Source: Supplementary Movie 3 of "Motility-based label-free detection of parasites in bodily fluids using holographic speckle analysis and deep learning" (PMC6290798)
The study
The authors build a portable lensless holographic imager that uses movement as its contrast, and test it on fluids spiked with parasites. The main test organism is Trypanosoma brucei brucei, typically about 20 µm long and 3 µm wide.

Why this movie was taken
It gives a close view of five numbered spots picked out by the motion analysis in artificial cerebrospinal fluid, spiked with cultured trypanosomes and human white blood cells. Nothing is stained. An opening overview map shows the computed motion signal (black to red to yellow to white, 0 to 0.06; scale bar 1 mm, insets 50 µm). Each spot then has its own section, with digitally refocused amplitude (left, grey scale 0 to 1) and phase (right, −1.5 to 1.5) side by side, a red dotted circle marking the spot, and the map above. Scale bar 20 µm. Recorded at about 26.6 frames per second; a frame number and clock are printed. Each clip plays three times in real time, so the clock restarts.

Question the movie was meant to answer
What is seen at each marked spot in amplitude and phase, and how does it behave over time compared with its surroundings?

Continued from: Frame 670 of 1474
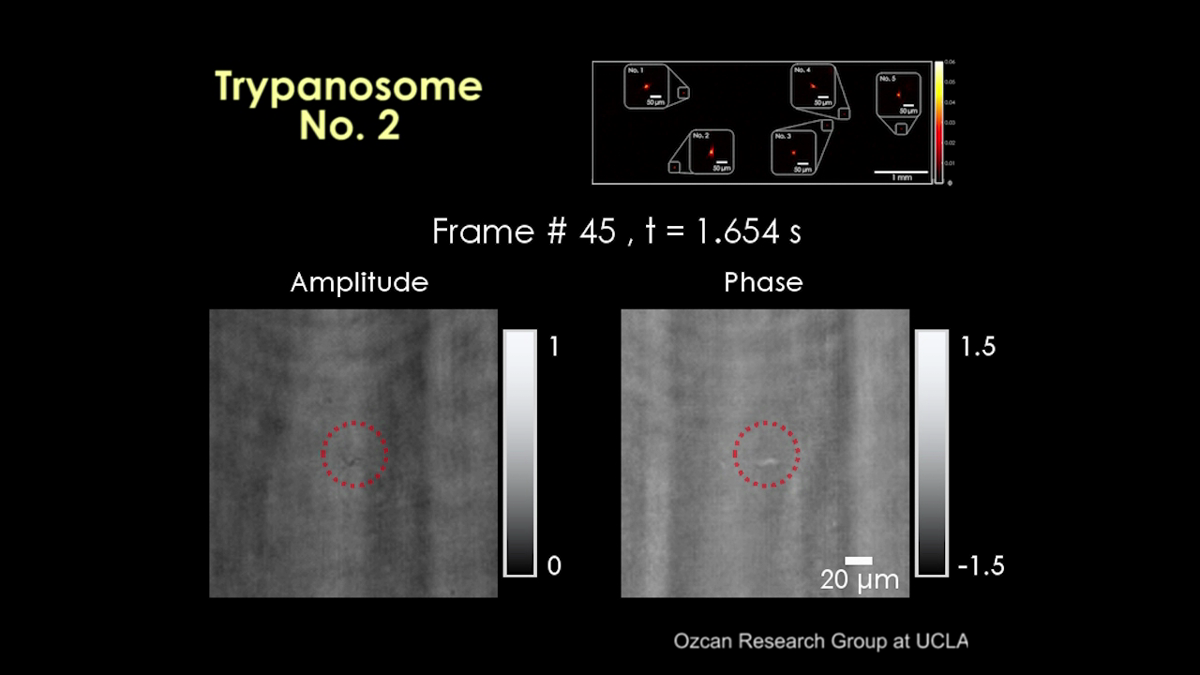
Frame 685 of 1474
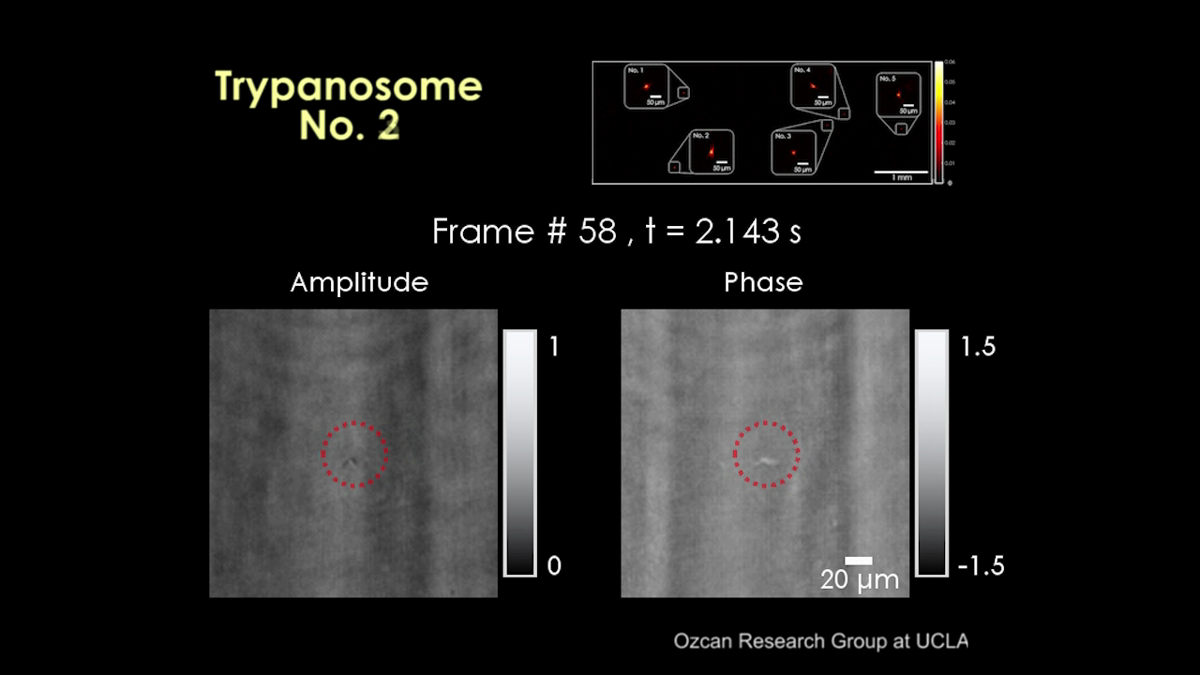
Trypanosome No. 2 goes through another cycle of bending without leaving its spot. Its gently curved body straightens into a level rod by 1.77 s, tips the opposite way by 1.88 to 1.96 s, then buckles into a low arch by 2.07 to 2.14 s. The arch recalls the one at 0.68 s, so the cell repeatedly returns to similar shapes, as expected if its flagellum keeps driving waves along the attached body. At about 26.6 frames per second, beats at published rates are too sparsely sampled to count or to show which way they travel.

The amplitude trace nearly disappears when the rod is straight and level, then returns as a dark caret when the body arches. The cell probably lies flat near the focal plane at first, then lifts or rolls partly out of it, so its beating is likely three-dimensional. Its centre still barely moves, leaving tethering and tumbling unresolved. Because the clip repeats, this adds detail rather than independent evidence.

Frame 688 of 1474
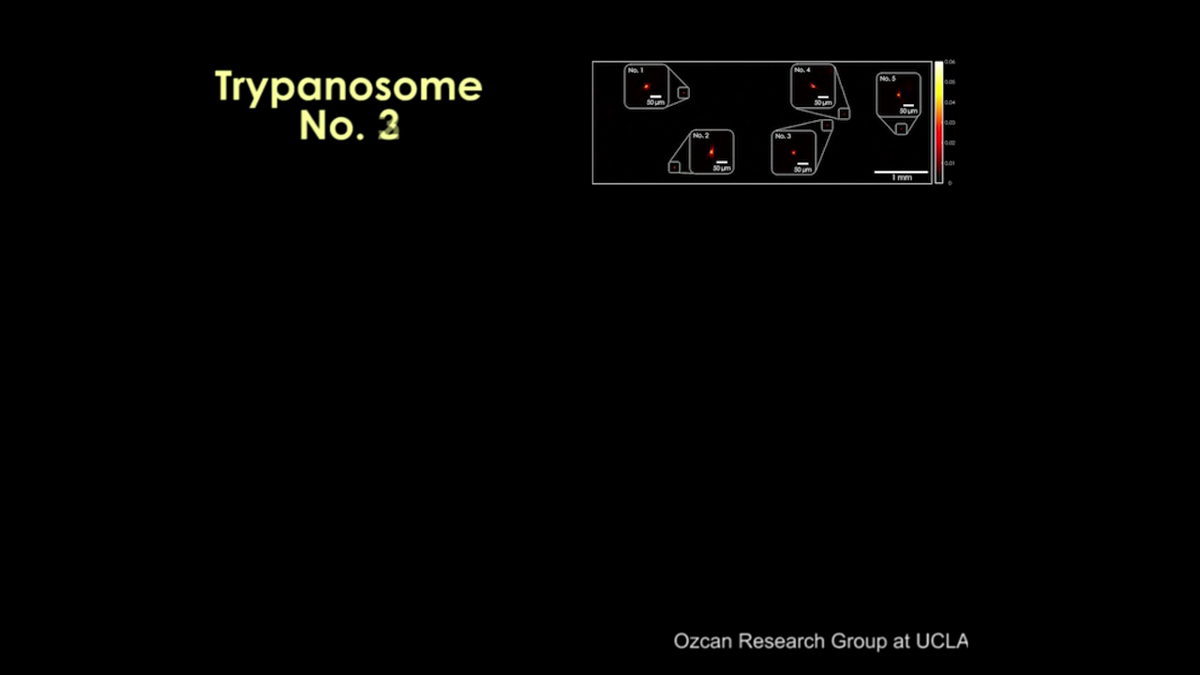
No trypanosome is imaged at this moment. The views of No. 2 have been removed before those of No. 3 appear, so the cell's disappearance is an edit. No. 2 was still arched at 2.14 s, and nothing suggests that its flagellum had stopped or that it swam away.

Source No. 3 lies about 3 mm from No. 2 on the map, several minutes of travel at typical published swimming speeds, so it is almost certainly a different cell and a third test of whether a motion signal marks a beating parasite. Its motion core is the most compact of the five. That could mean shallower bending, a body tipped along the light path so that its beats project onto a small area, or simply less diffraction at its depth. No. 2 flexed strongly with little displacement despite its long flare, so the size of a map signal is a poor guide to distance swum. Only No. 3's changing outline can separate these possibilities.

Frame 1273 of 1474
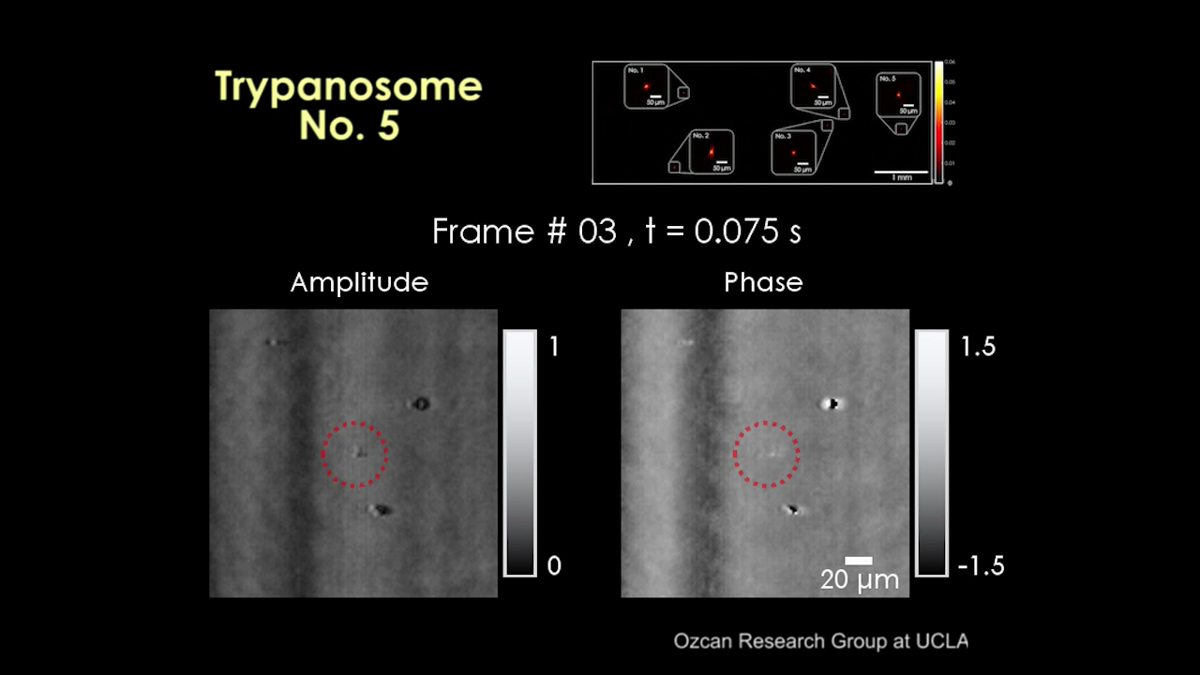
Sources No. 3 and No. 4 are also slender cells reshaping in place. No. 3 begins as a compact spot, dark in amplitude and strong enough in phase to wrap, and stays so until about 0.30 s. It then lengthens through a short curved rod into a nearly level, wavy body about 13 µm long, bends into a V near 1.65 s and shrinks back to a spot by about 2.0 s. The cell probably starts almost end-on, so that light crosses its length, tips flat, then tips up again. Time spent on end would help explain its compact motion core. No. 4 lies flatter: it curls into a hook at 0.2–0.5 s, looks short and kinked near 1.05–1.3 s, then hooks again and swings about 45° into a straight rod some 13 µm long by 2.1 s. Both centres stay within about 5 µm while their surroundings show no comparable change.

Source No. 5, at 0.075 s, is a very faint candidate cell: a weak, broken streak roughly 10 µm long in phase and a small smudge in amplitude. That fits a thin trypanosome that is tilted or partly out of focus, but one instant cannot show beating. Two compact bodies about 45 and 60 µm away are much stronger in both views, with wrapped phase cores, as in white cells, although debris is possible. Both should lie within the No. 5 inset, yet only the faint central object has a motion core. A third streak about 100 µm away could be debris or an inactive parasite.

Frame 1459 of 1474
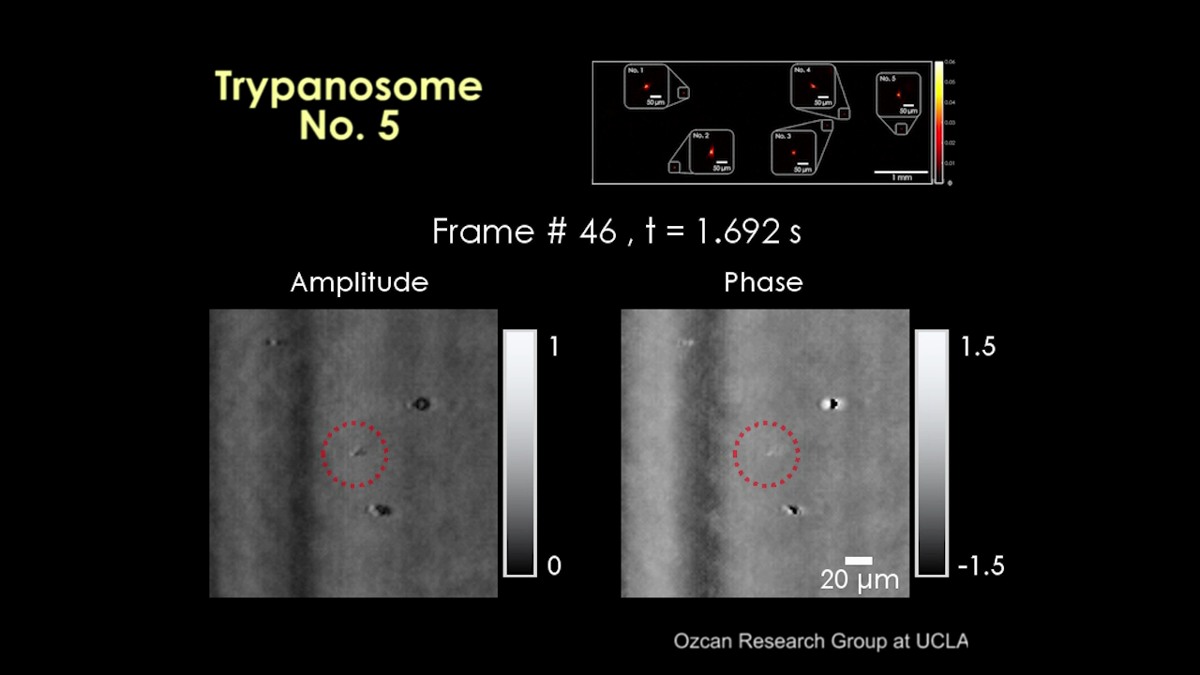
Source No. 5 is an active, flexing cell, which its poor outline at 0.075 s could not show. In clock order, its weak, nearly level streak gains a short upright arm by 0.71 s, is hooked at 0.87 s and curved at 1.05 s, then appears as a straighter, sloping rod from 1.69 to 2.14 s. The rod is longest and clearest at the end, so the cell probably began bent or tipped along the light path and later lay flatter. Waves along an attached flagellum would explain both the bending and the turning, making a trypanosome likely, though rolling of a curved body may contribute.

Its centre shifts only a few micrometres, so like No. 1 and No. 2 it beats without clear swimming, whether tethered or tumbling. The two strong, probable white cells and the fainter streak about 100 µm away keep their shapes and places. Movement therefore picks out the optically weakest of these objects, although a parasite that had stopped beating could be missed.

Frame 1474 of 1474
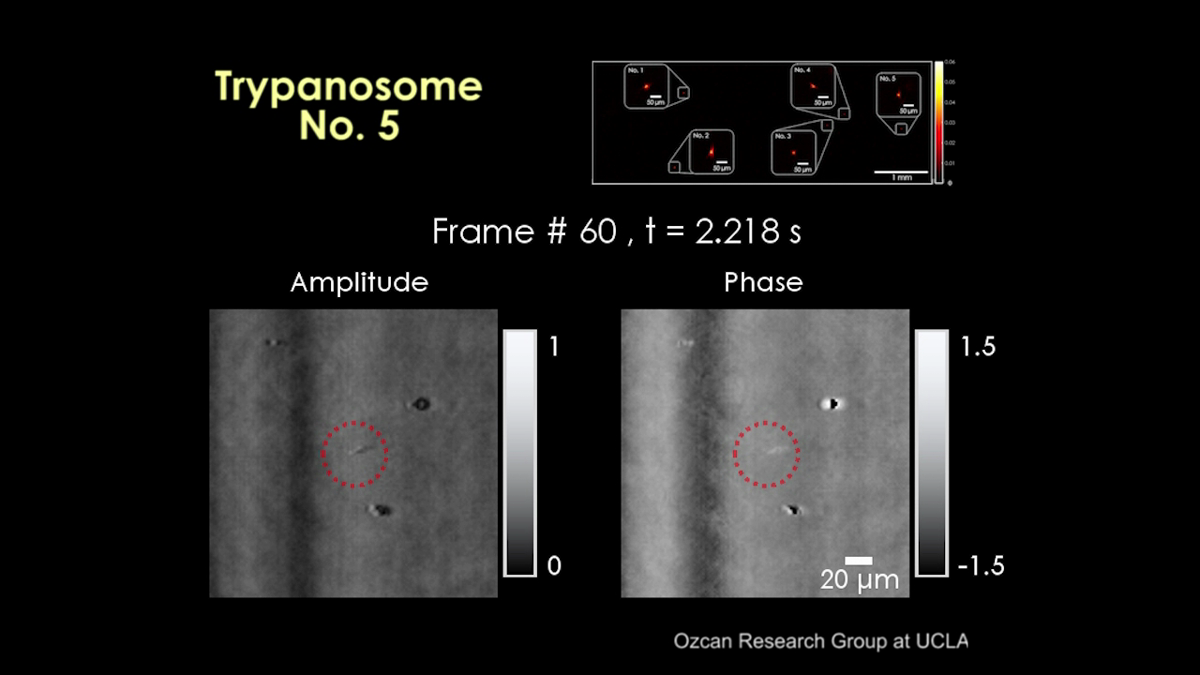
Trypanosome No. 5 is unfolding or tipping flatter into the focal plane without leaving its spot. Its short, broken streak, about 10 µm long at 1.69 s, lengthens to about 15 µm by 1.80 s, so most of the change takes only about a tenth of a second. It then holds as a sloping rod of roughly 16–20 µm to the end, turning only slightly shallower by 2.22 s. That approaches the full length of *T. brucei*, which strengthens its identification. The quick lengthening is probably the bent body straightening or tipping flat, the net result of one or a few flagellar waves, and the later turn is slower. Single beats are not resolved here, and a change in depth could also contribute. Most of this replay repeats earlier evidence.

The two probable white cells and the distant streak stay unchanged. Across all five sources, the motion signal therefore comes from thin cells flexing, tipping or turning in place, not from clear swimming or from optical bulk alone. Tethering and tumbling are still not separated.

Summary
*Trypanosoma brucei* has one flagellum attached along its body, and other work shows that dynein-driven waves bend the whole cell. This suspension tests whether that activity marks live parasites among quieter white cells. The opening map shows five isolated motion sources, each with a core about one cell across.

In its clip of about 2.2 s, No. 1 goes from a tilted rod through level to the opposite slope by 0.34 s, is hooked at 0.5–0.9 s, flattens by 1.6–1.8 s and is kinked by 2.22 s. No. 2 starts as a V, arches the opposite way by 0.68 s, swings to the opposite slope near 1.2 s and arches again by 2.07–2.14 s. No. 3 begins as a compact spot, lengthens to a wavy rod about 13 µm long and is a spot again by about 2.0 s, as if tipping from end-on to flat and back. No. 4 hooks at 0.2–0.5 s and swings into a straight rod by 2.1 s. No. 5 is faint at first, hooked near 0.87 s, and lengthens from about 10 to 15 µm between 1.69 and 1.80 s, then holds at roughly 16–20 µm. All five stay within about 6 µm of where they began, so their flagella probably flex and turn them without clear swimming. Probable white cells near Nos. 1 and 5 keep their shape and place. Single beats were not resolved.

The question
The movie answers it for all five spots: each holds a thin cell that repeatedly bends, tips or turns while its surroundings show no comparable change (movie frames 217–421, 484–685, 748–949, 1003–1204 and 1273–1474). Most are faint in amplitude and clearer in phase, but No. 3 is a strong dark spot in amplitude when compact, and No. 5 is weak in phase. Rounder, optically stronger bodies beside Nos. 1 and 5 fluctuate several times less in amplitude than the marked cells. In phase the wrapped cores beside No. 5 flicker without a change of outline, so fluctuation in raw phase alone would mislead there. The map may also have been normalised against strongly scattering objects, so the steady outlines in the close-ups are better evidence than the dark map that these bodies are quiet. The replays add no independent evidence, and without a stain the identities of parasites and white cells rest on shape and behaviour.

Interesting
1. None of the five active cells made clear headway. They could be stuck to the chamber wall or tumbling. In other work, cultured cells in open fluid often reverse their beat and tumble (PMC3499580), and tumbling tracks advance at only about 3–4 µm per second (PMC3358310), which would fit the small shifts here. I am confident of the lack of progress over 2.2 s, but not of its cause. Longer three-dimensional tracking at 100 frames per second or more, in coated and uncoated chambers, would separate these.

2. Body shapes change smoothly between images 0.04 s apart and take roughly 0.1–0.5 s to turn over, slower than the roughly 18 beats per second published for forward swimmers. The movie may show rolling, tipping and net turning while fast beats go unresolved, or the cells may be beating slowly. No. 3's changes from spot to rod and back make me fairly sure that motion leaves the image plane. A fluorescent flagellar marker with fast volumetric imaging would show which.

3. A faint streak about 100 µm from No. 5 stays still. It could be a dead or paused trypanosome that motion detection misses, but debris is equally plausible, so my confidence is low. A viability dye and a trypanosome-specific antibody, applied after recording, would test this.

